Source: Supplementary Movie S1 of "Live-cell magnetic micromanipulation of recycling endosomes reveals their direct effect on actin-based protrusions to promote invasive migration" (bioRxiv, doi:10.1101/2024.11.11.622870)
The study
The authors use magnetic nanoparticles and a magnetic tip on a micromanipulator to try to reposition proteins and Rab25 recycling endosomes inside living A2780 human ovarian cancer cells, and examine F-actin and cell shape.

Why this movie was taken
It is a test of the tool with particles alone. The cells stably express LifeAct-iRFP670 (F-actin); no nanobody or Rab25 fusion is listed for them. GFP-coated magnetic nanoparticles (GFP-MNPs) were microinjected. Cells sit on fibronectin-coated coverslips; spinning-disk confocal. Left: merge of GFP-MNPs, F-actin and brightfield, where the magnetic tip appears as a shadow. Middle: GFP-MNPs (green). Right: F-actin (multicolour intensity scale). '+ Magnet' is a printed label; the red arrow was added by the authors. The file opens with a title card. One frame every 3.18 s, 18 min 33 s in total; clock printed as min:s. Scale bar 10 µm in the movie legend but 20 µm in the figure legend, so unsure.

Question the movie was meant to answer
How does the distribution of GFP-MNPs inside living cells behave when the magnetic tip is placed and moved nearby?

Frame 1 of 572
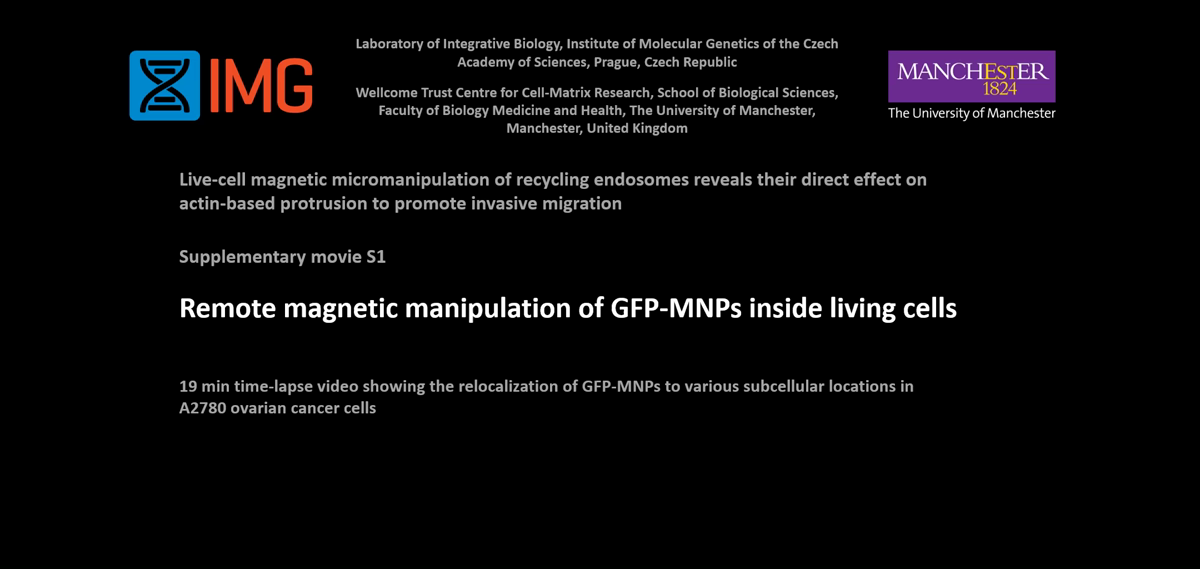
The system is the cytoplasm of A2780 ovarian cancer cells spread on fibronectin, to which they typically adhere through integrins. Their actin filaments, reported here by LifeAct-iRFP670, form a cortex beneath the membrane, bundles tied to adhesions and networks that push out protrusions. The cytoplasm is a crowded meshwork of filaments, organelles and macromolecules. Small inert particles can diffuse through it, while larger or sticky ones tend to be caged or captured in vesicles.

The microinjected GFP-coated magnetic nanoparticles are passengers in this space. With no nanobody or Rab25 fusion listed, they have no intended endosomal cargo, so the test is mainly physical: can a field gradient from the tip outcompete diffusion and cytoplasmic drag, and do the particles disperse again when the tip moves? Freely mobile particles should gather on the side of each cell facing the tip and be stopped by its cortex and membrane; trapped particles should respond weakly or stay put. The F-actin signal will show whether cell shape or actin changes alongside.

No cell is visible yet, because this frame is only the title card. It announces particle relocalization, but the starting particle distribution and actin organization remain to be seen.

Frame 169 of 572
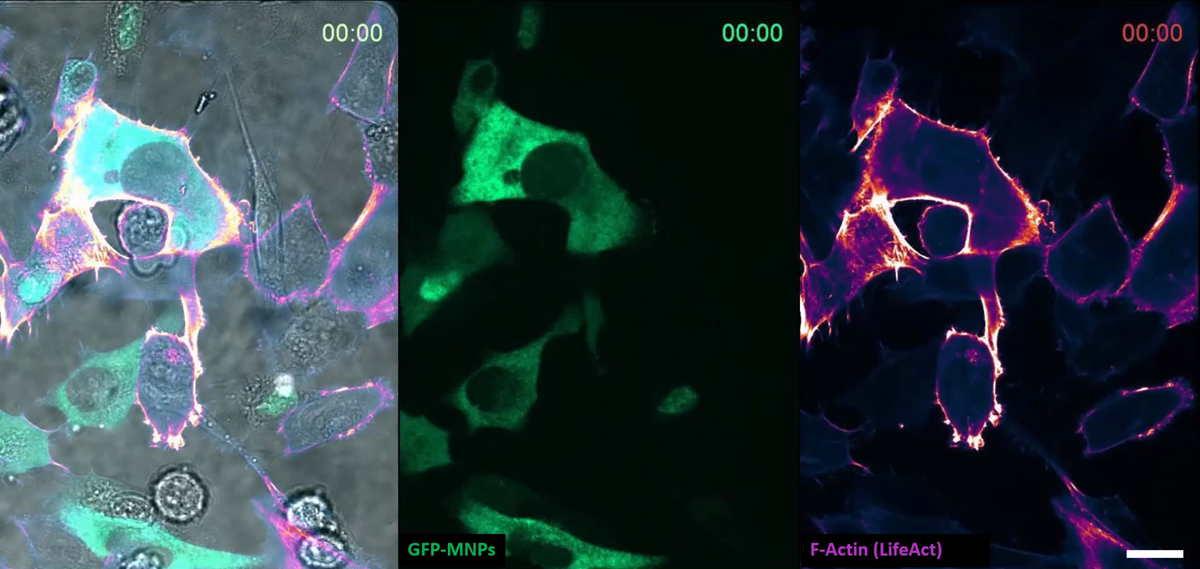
At the clock's zero, the injected cells hold GFP-MNPs spread through the cytoplasm, so many of the particles are probably dispersed rather than packed into vesicles. The nucleus of the large, brightly filled cell stands out as a dim oval, as does that of a fainter cell below. The particles are probably too large to pass readily through nuclear pores, which would leave the cytosol as their working space. A small dark body beside the large nucleus also excludes them, perhaps a vacuole or micronucleus.

The large cell is not evenly loaded: signal is stronger on one side of its nucleus. Cell thickness, incomplete mixing after injection or an unseen magnet could explain this, so it is not yet evidence of pulling. A neighbouring cell has a compact bright patch, possibly aggregated particles or an injected nucleus.

F-actin lines the cell edges and fine spikes, with no matching asymmetry that would tie it to the particles. No tip shadow or magnet label is visible, making this the apparent baseline.

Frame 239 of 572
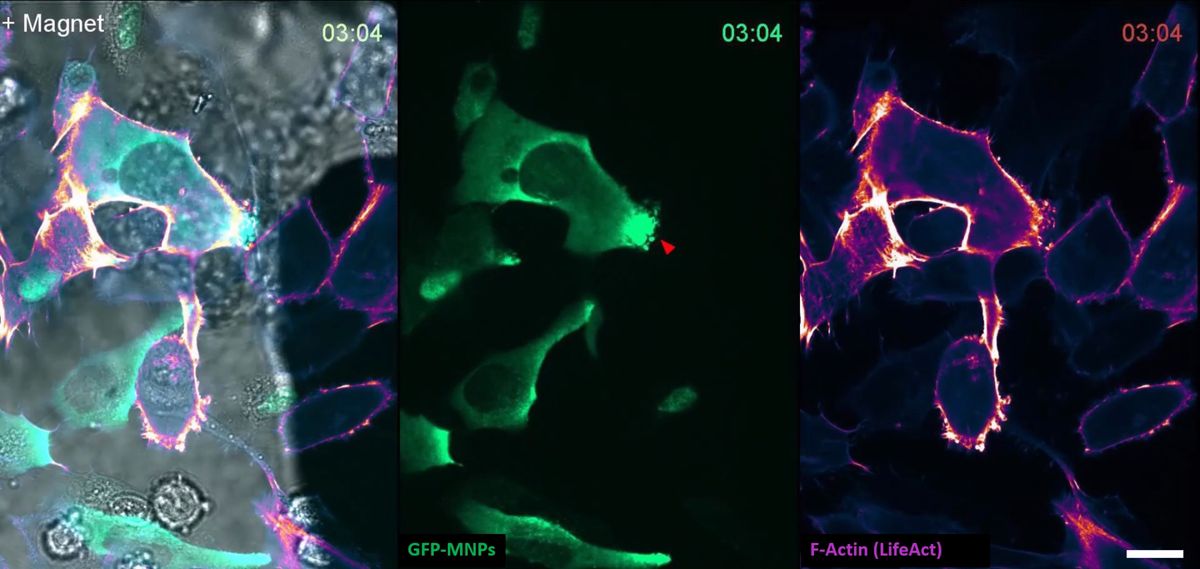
The GFP-MNPs are being dragged through the cytosol toward the magnet and stopped at internal and cortical barriers. Before the tip's shadow enters view, they collect along the lower-left cell's edge (nearly twofold by 00:28) and in the large cell's pocket between nucleus, dark body and lower edge. From about 01:06 a separate pool builds at the large cell's outer corner and becomes a dense cap by 03:04. The initially bright far side loses about 60% of its signal, so that pool was largely mobile and probably supplied the cap. Some particles remain wedged beside the nucleus, which seems to stand in their path. The middle cell polarizes tipward too, loading its narrow protrusion.

Magnetic drift is thus outcompeting diffusion. Beaded signal at the cap's rim suggests particles entering small protrusions or blebs, though clustering is possible. The neighbour's compact patch barely moves, consistent with trapped or nuclear particles.

The rounded, unloaded cell enclosed beside the large cell blebs and shifts within its gap. Otherwise cell outlines and F-actin stay largely unchanged, arguing against whole-cell movement or actin remodelling as the cause.

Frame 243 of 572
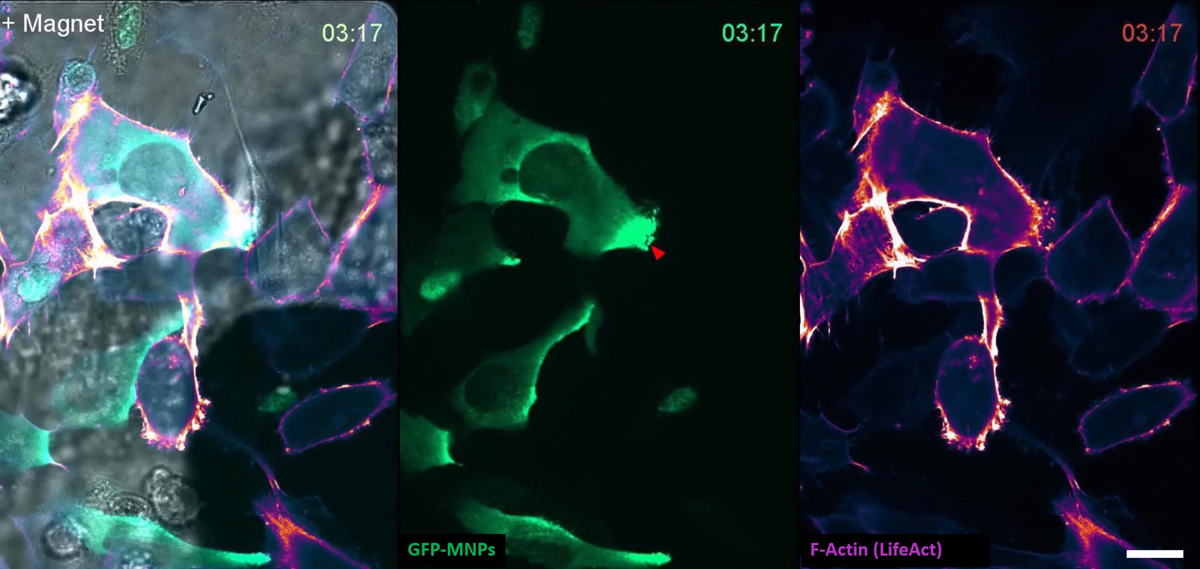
The large cell's particle cap is already being re-aimed as the magnet shifts. The tip's shadow withdraws from beside the cell toward its lower side over about 13 s, and the compact, rounded cap of GFP-MNPs flattens into a wedge that slides a short way along the cell's lower edge. The particles were therefore probably not locked in place by packing or by binding to the cortex: when the direction of pull changes, at least some slide along the cell boundary within seconds. Some diffusive spreading may also contribute, since the force on this cell has probably weakened as well as turned.

The lower-left cell responds just as fast. The upper part of its loaded edge loses about 40% of its signal and the lower part falls less, so its particles are shifting downward too. The middle cell keeps its tipward gradient with little change.

Beads of signal remain on the large cell's rim, where LifeAct also marks small actin-lined projections. That favours particles held in protrusions or blebs, which would empty more slowly through narrow necks. Cell outlines and F-actin hold steady, so the cargo is moving without detectable actin remodelling.

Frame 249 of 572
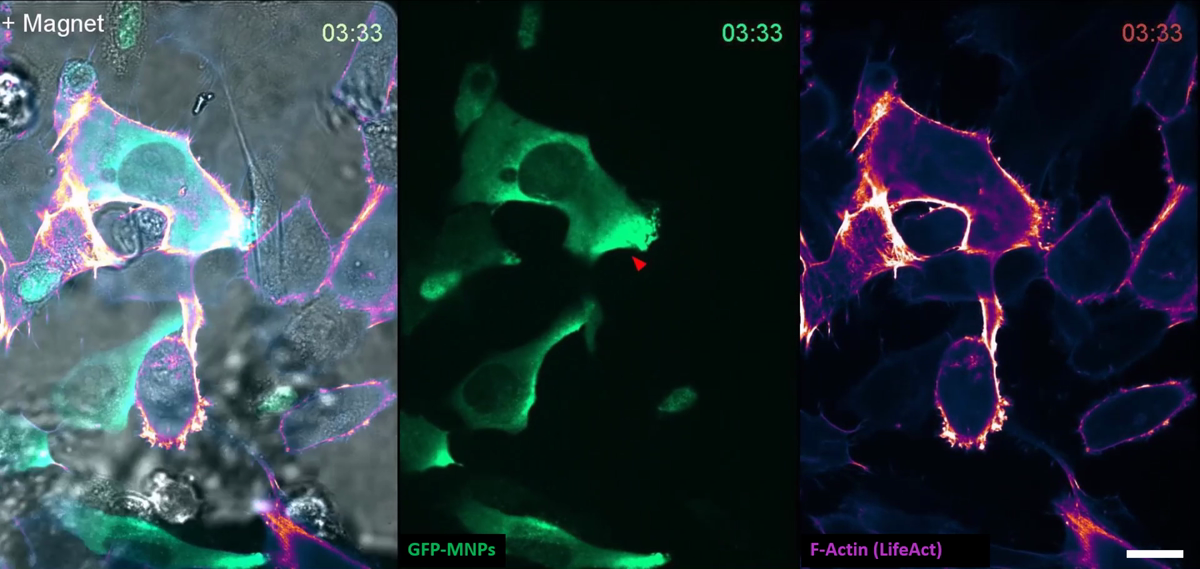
The large cell's particle pool is now spreading as well as turning, as the pull on this cell probably weakens. Over 16 s the tip's shadow retreats past the lower cells until only its margin remains at the edge of the field. The dense GFP-MNP cap at the cell's corner loosens into a broader wedge whose leading part slides a few micrometres along the lower edge, grading into the cytoplasm behind. The sliding follows the tip's retreat, so magnetic drift probably still steers the particles, while diffusion widens the pool. The lower-left cell supports re-aiming: its lower corner gains about 30% while the upper part of the same edge loses about half. The particles in the middle cell's narrow protrusion become less concentrated at its end and line the cell's side nearer the tip.

Beads at the large cell's original corner stay behind as the main pool moves, strengthening the case for a slowly exchanging or trapped fraction. F-actin and cell outlines remain steady, so this redistribution needs no visible cortical remodelling.

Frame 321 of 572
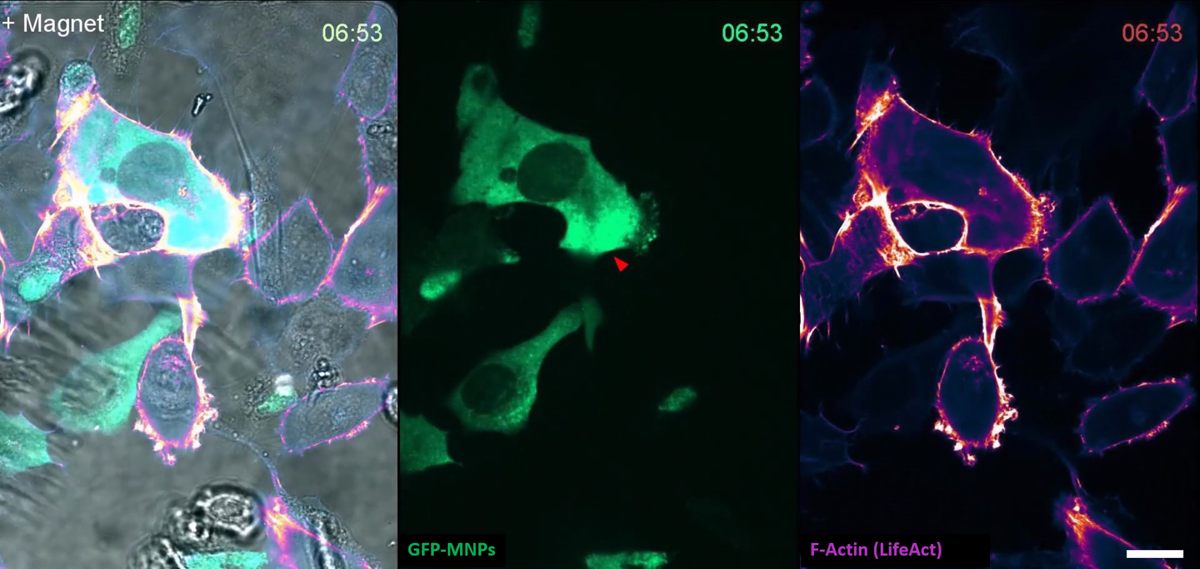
The particles are redistributing now that the tip is out of view, but at very different rates in different cells. The lower-left cell evens out: its edge-to-interior GFP-MNP ratio falls from about 3 to 1.4 in two minutes, so that pool was held by force rather than stable binding. In the middle cell, the thin line along the edge softens into a broader band, yet its particles stay on the side that had faced the tip, and a few puncta appear.

The large cell's corner signal falls by about 30% as the pool backs up into a broad lobe between nucleus and lower edge, while the far cytoplasm regains about half as much signal again. Slow mixing of a dense pool, residual pull from the unseen tip, or both could keep the lobe. In other cells, injected 40 nm particles took from 2 to 35 min to relax [PMC8471295]. Beads at the old corner thin out but remain.

The elongated cell at the bottom largely vanishes between 03:48 and 04:04, just after the tip leaves, and probably retracted or was dislodged. Elsewhere, cell outlines mostly hold. Actin-rich projections keep remodelling on the oval cell without detectable GFP, so particle loading is not needed for that activity.

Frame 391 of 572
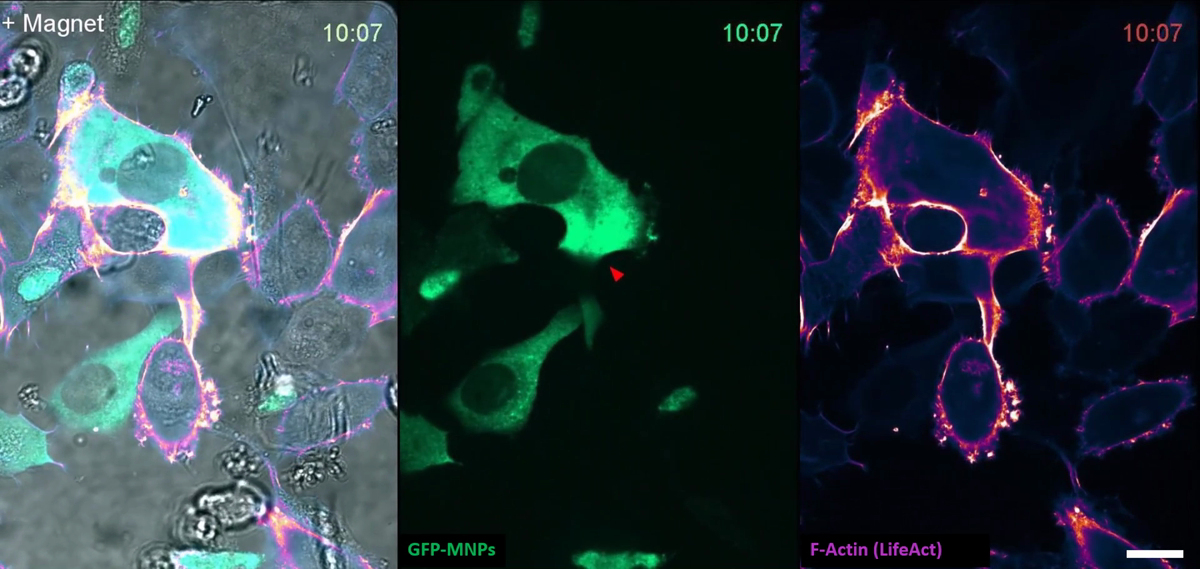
The large cell is holding a near-steady imbalance of particles. Over three more minutes its GFP-MNP lobe between nucleus and lower edge barely changes, while the far cytoplasm gains a little signal. The middle cell is also still lopsided, with more particles and scattered puncta on the side that had faced the tip, although the lower-left cell stays close to even. Persistence is therefore not peculiar to the large cell. Slow mixing in crowded cytoplasm remains possible, since injected particles elsewhere took minutes to tens of minutes to disperse [PMC8471295]. A weak pull from the unseen tip, with the magnet label still on, or a thicker cell region could also contribute.

At the old corner, the hazy fringe of GFP beads thins to a few brighter points while LifeAct becomes more punctate just outside the edge. The small protrusions there are probably retracting or breaking up, leaving some particles trapped. F-actin also weakens at the junction left of the small enclosed cell, and the unloaded oval cell's projections keep remodelling. These local changes do not track the lobe, and overall cell shapes hold.

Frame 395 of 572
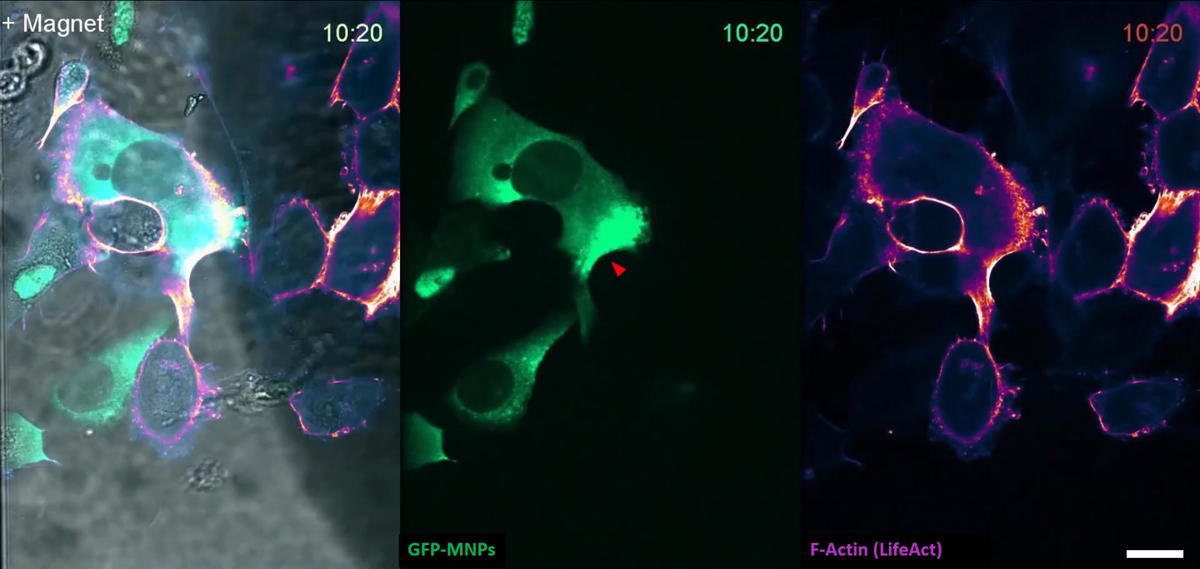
The large cell's mobile GFP-MNPs are packed against its cortex again, with the tip's shadow coming in over the neighbouring cells on the cap's side. By 10:16 the broad lobe has become a dense cap at that corner, trailing down into the stalk, and the cytoplasm behind is dimmer. This fits renewed magnetic drift of a pool that stayed free, but its speed cannot be judged. Between 10:10 and 10:16 the whole view changes in one step: loose round bodies and the lowest cells vanish, the field shifts slightly, the large cell's lower edge becomes concave and the oval cell's projections dim. A pause or refocusing of the recording is the likeliest reason, with disturbance by the tip as another, so these are not evidence of retraction or actin remodelling.

From 10:16 to 10:20 the tip advances and the corner gains only a little more signal. The cap's beaded edge reaches past the main LifeAct band, so some small protrusions or blebs there probably hold particles, contrary to my suggestion that they were retracting. The bright pocket between the nucleus and the enclosed cell persists, probably particles held up by these obstacles.

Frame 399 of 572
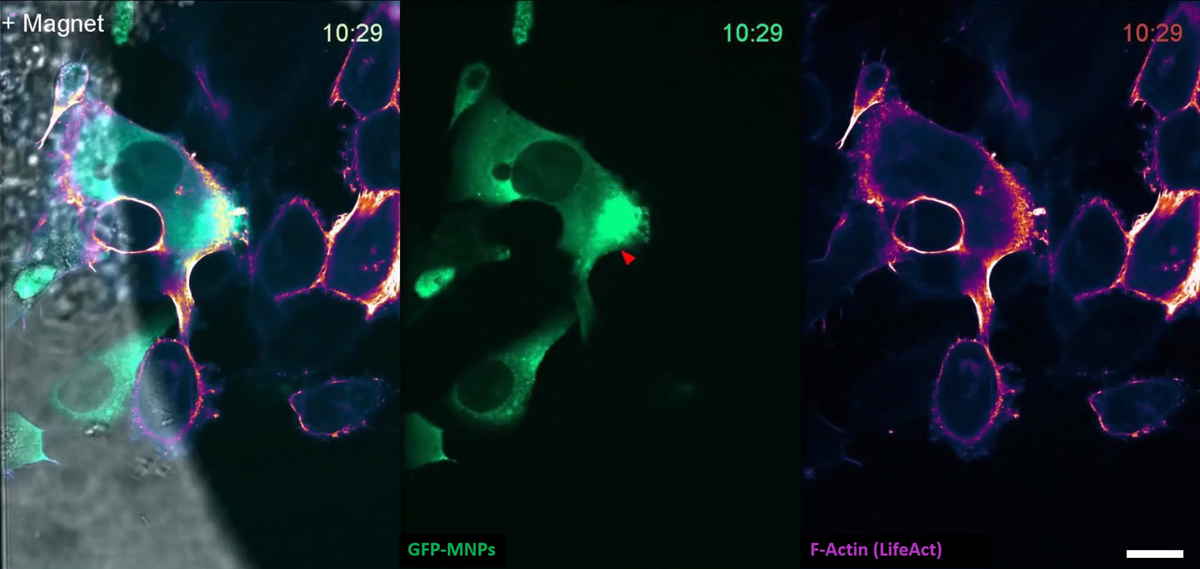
The magnet is compacting and re-aiming the large cell's particle pool. Over about 9 s, the GFP-MNP cap, which had trailed along the concave lower edge, draws up into a rounder mass at the corner. The trailing GFP thins, as does the patch between the nucleus and enclosed cell. That patch's particles are therefore probably delayed by these obstacles rather than bound, and are now draining toward the cap, although a slight focal shift could contribute to the dimming.

The tip's shadow sweeps over most of the large cell, yet the cap does not follow its advancing edge. The strongest pull therefore probably lies elsewhere, toward or above the corner, and the shadow's edge is a poor guide to force direction. The middle cell's distribution changes little, perhaps because it feels a weaker gradient.

LifeAct still marks the same cortex, concave edge and oval-cell projections, so the pool is moving without obvious actin reorganization. The beads at the corner also persist, consistent with particles held in small protrusions.

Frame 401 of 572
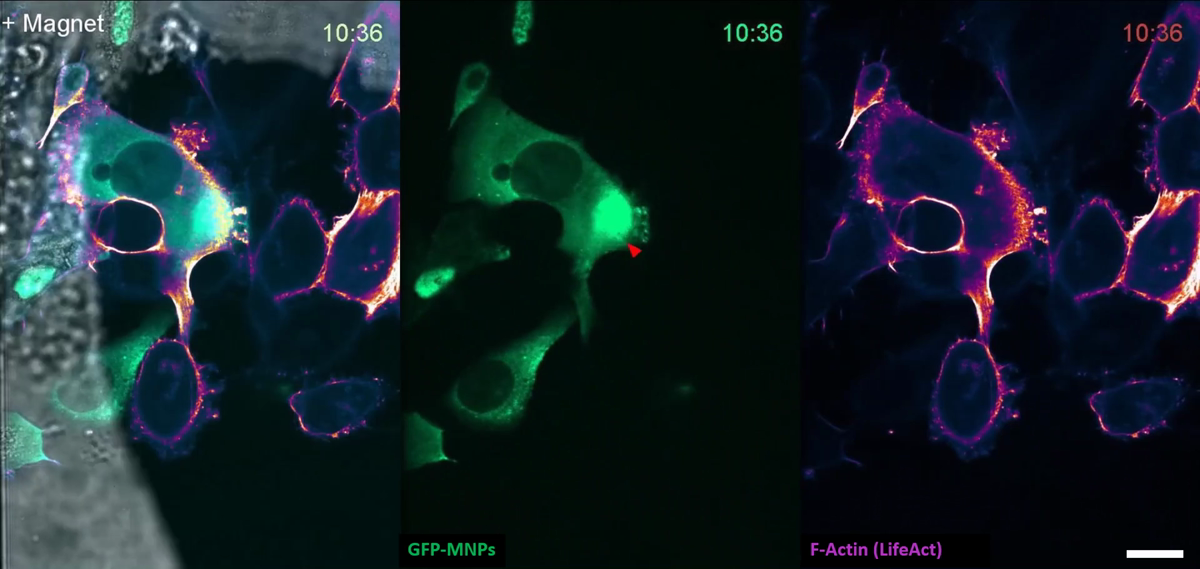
The large cell's mobile GFP-MNPs remain held in a dense pool, but its outer margin draws inward from the corner. The pool becomes a compact, smooth-edged oval while discrete beads stay outside it at the membrane projections. This separation supports a mobile pool moving independently of particles trapped in, or slow to leave, narrow protrusions. The tip's shadow shifts over the cells, exposing its upper boundary, so a new pull direction, perhaps with more of it directed upward, probably reshapes the pool.

An actin-rich tuft appears on the large cell's upper edge within one 7 s step, without detectable GFP. It could be a ruffle or cluster of blebs, but the beads, the middle cell's puncta and the oval cell's fringe also sharpen, so a focal shift may have revealed it and tightened the pool's outline. The tuft's lack of particles and its distance from the pool give no evidence that the MNPs triggered it.

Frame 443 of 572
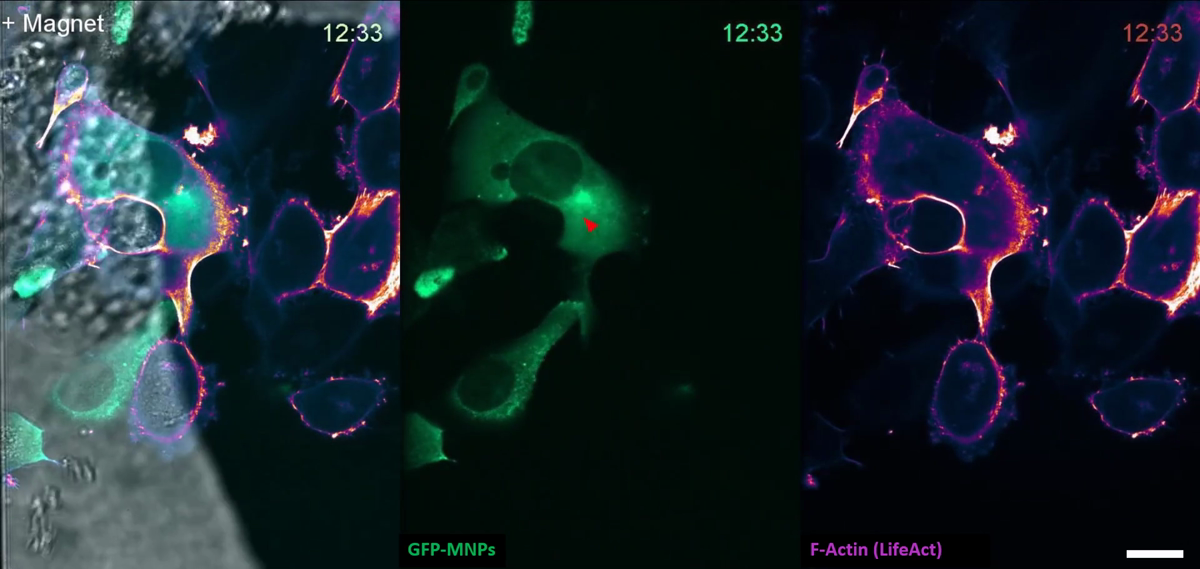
The large cell's mobile GFP-MNPs follow the changing pull across the cell and probably also out of the imaged plane. By 10:58 the dense corner cap has broken up, and the pool drifts inward over about 40 s to form a crescent against the cortex bordering the enclosed cell by 11:14. Meanwhile the cell's total signal falls by about 30% and never reappears elsewhere in the section. LifeAct and the neighbour's compact patch hold steady, so bleaching or defocus is an unlikely cause. With the tip's shadow over the cell, particles are most simply being lifted toward the upper membrane. Signal over the nucleus rises slightly, consistent with particles above it. The middle cell's pool also dims by about a fifth.

As the shadow reverses course after 11:33, the crescent moves along the border and gathers into a compact patch beside the nucleus by 12:33, about a minute later. The nucleus itself stays dark, so it probably acts as another barrier.

The corner beads fade, suggesting that their particles drain or the projections shrink. LifeAct changes little along the main cortex. The tuft shrinks, returns brighter, then separates from the edge. It is more likely a cell fragment or tip-borne debris than the ruffle or bleb cluster I proposed.

